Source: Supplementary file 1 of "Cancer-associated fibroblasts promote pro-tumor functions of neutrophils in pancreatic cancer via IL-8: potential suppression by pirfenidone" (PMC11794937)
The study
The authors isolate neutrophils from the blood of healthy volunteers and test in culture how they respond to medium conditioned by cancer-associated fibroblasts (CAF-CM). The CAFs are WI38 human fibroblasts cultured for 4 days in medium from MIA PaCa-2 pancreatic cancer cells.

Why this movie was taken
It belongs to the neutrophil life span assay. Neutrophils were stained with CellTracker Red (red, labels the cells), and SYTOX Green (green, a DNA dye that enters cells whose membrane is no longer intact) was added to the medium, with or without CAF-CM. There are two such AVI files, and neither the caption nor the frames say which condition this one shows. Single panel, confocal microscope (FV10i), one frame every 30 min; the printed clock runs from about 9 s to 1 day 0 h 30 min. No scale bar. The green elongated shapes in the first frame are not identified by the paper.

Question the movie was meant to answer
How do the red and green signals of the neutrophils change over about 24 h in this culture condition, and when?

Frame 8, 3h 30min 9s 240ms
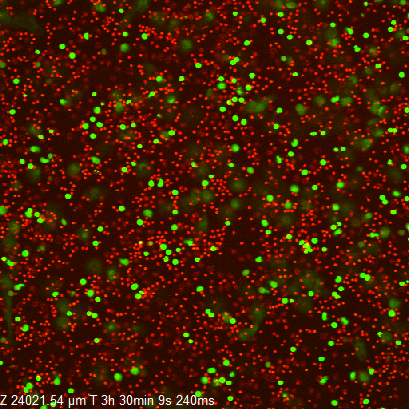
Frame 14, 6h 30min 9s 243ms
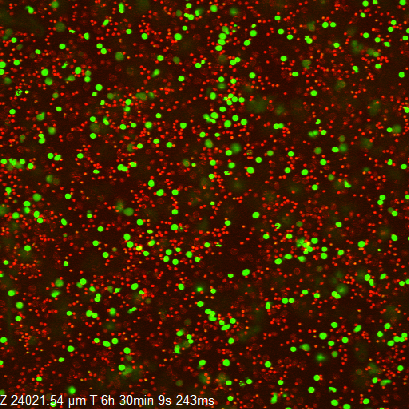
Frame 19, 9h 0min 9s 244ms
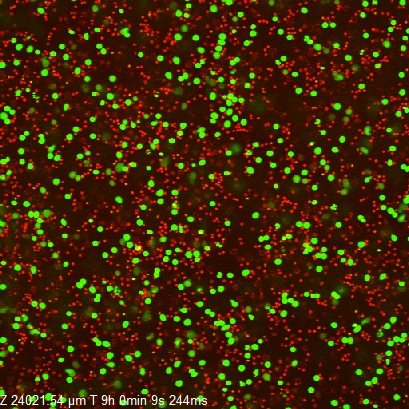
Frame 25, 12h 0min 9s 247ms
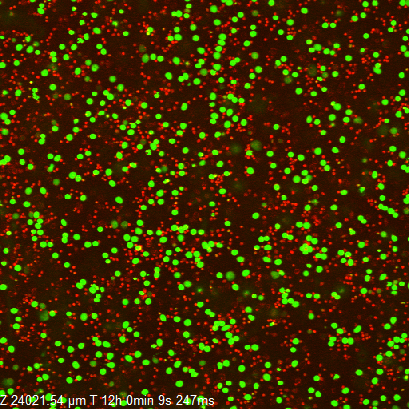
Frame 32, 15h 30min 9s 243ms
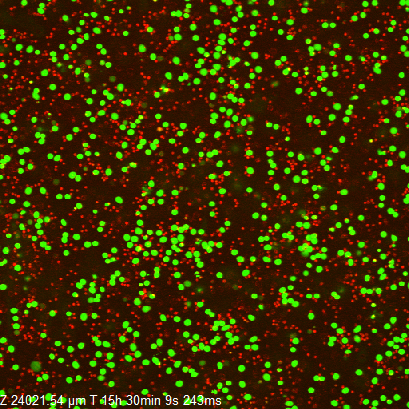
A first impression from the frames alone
Adjacent neutrophils in a row become SYTOX-positive one after another. Frames: a row that holds only a few SYTOX-positive bodies at 9-9.5 h fills with contiguous ones by 11 h, and most of them then stay fixed. Other dense patches, such as the one at lower centre, also fill in by addition next to existing dead cells. Inference: dying neutrophils may raise the death probability of those touching them, through released proteases, histones, oxidants or chromatin. Deaths could also cluster simply because live cells are crowded there or because neighbours arrived and aged together. The notes call the deaths scattered and do not test local correlation.

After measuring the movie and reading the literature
No sign that neutrophil death spreads between neighbours
A row of neutrophils does gain dead cells over about two hours, but of 551 timed deaths in this movie 66 came soon after a close neighbour's death, against 69 expected by chance, so a clear neighbour-to-neighbour spread is not seen.

A row of neutrophils seemed to die one after another. The best match to that row, in the crowded patch left of and below centre, does gain dead cells by 11 h. But five members were already SYTOX-positive or turning by frame 20; the change by frame 23 is two stable cells and one that later vanishes, in no spatial order. Shuffling death times produces equally busy windows (6 observed, 5.8 expected).

Two tests were needed: do close neighbours die at similar times, and does a live cell's risk rise after a neighbour dies?

Evidence against my reading comes first. In this movie pairs 9-12 px apart die within an hour of each other somewhat often (50 against 39.5), as do pairs at 22-30 px (263 against 230); the family-wise p is 0.054. The bins between are low, and the companion is flat. In the companion, deaths are slightly commoner beside any earlier-dead cell (OR 1.24, 1.05-1.44), though not here (0.92).

For it: touching pairs (4-9 px) give 32 against 34.9 here and 39 against 38.9 in the companion. Of 551 deaths here, 66 followed a neighbour's death within 12 px and 1.5 h, against 69.2 expected (OR 0.95, 0.72-1.21); in the companion 88 of 580, against 81.0 (1.10, 0.85-1.36). In frames 19-24, the period named, 19 of 145 against 23.3. Restricting to deaths with a detected red precursor gives 38 of 339 against 42.9. Planted 1.5-fold risk would have given 1.43 (range 1.21-1.69), so an effect that large is disfavoured in this movie; 1.25-fold is not excluded.

The patch is crowded: 1.3 times average live density and 1.5 times the later deaths, so density covers most of it, not all. Across 64 tiles deaths follow cell number, and the fraction dying does not rise with density. Drift and focus are steady.

Seen: timing and position of SYTOX onset in one field per movie. Untested: what kills the cells, well-mixed factors, effects under 30 min, and any inhibitor. Only 59-70% of deaths had a detected precursor.

The paper plots only total living area (Fig. 2E); Fig. S4 shows still fields at 12 h. Spread of NETosis between neutrophils is known with strong inducers (PMC10980821); these two fields add no case. The row is real, but contagion is not supported.

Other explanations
Contact or short-range contagion (proteases, histones, oxidants, chromatin), 1.5-fold or more, within 12 px and 1.5 h: about 5%. For: the row gains 2 stable positives and 1 transient in about 1 h; secondary NETosis exists; borderline 9-12 px bin. Against: 66 of 551 exposed deaths, 69.2 expected.
Weaker, slower or field-wide bystander effect: about 15%, not excluded. For: MOESM3 OR 1.24 (1.05-1.44) beside any earlier-dead cell. Against: main movie 0.92 (0.79-1.08); MOESM3 near recent deaths 1.10 (0.85-1.36); red cells beside bright green bodies are probably under-detected, which would raise the ratio (inference). A well-mixed factor, or one acting faster than 30 min, cannot be tested.
Crowding raising each cell's risk: not supported; fraction dying is flat or slightly lower in dense tiles.
Focus or drift as the source: not for the row as a whole; single bodies do come and go (x212).
Deaths organised by the green elongated shapes: main f5-8 p=0.05, other windows p 0.4-0.9; MOESM3 p=0.003 in one of five windows (f17-30; 22% of onsets within 12 px against 16%), others 0.2-0.25. Not consistent, not pursued.

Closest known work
Nearest, PMC10980821 (opened in passages), Auto-amplification and spatial propagation of NETs: NETosis after ionomycin/LPS rises with density, and NETotic cells induce secondary NETosis in nearby naive cells, reduced by DNase and TLR9 block and restricted to a plaque's rim. Same: the mechanism proposed. Different: strong inducers and confined cells; here no such inducer, and no local effect detected. Nothing is left as new beyond a negative result in two fields.
PMC7366688 (opened in passages): histones kill neutrophils within 1 h; plausibility only.
PMC10138317 (opened in passages): density-gradient isolation promotes NETosis within 8 h.
PMC11947162, PMC11639682 (abstracts only): ferroptosis spreading by contact or waves in other cells.
PMC8298094 (abstract only): pioneer neutrophils releasing chromatin in zebrafish swarms.

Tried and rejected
Checks returned nothing and were replaced by 10 and 23. A check's simulations were single draws (x1 gave 1.17 in the main movie), so I repeated them 15 times per level; this withdrew my earlier claim that a 1.25-fold effect is disfavoured. A check's closest bin (0.82, 31 against 38.0 pairs) suggested that neighbours die less alike; excluding pairs under 4 px (split or merged nuclei) it is 0.92, so that claim is dropped. Onset windows, block shuffles, density matching, short-lived tracks and precursor-only deaths were tried.

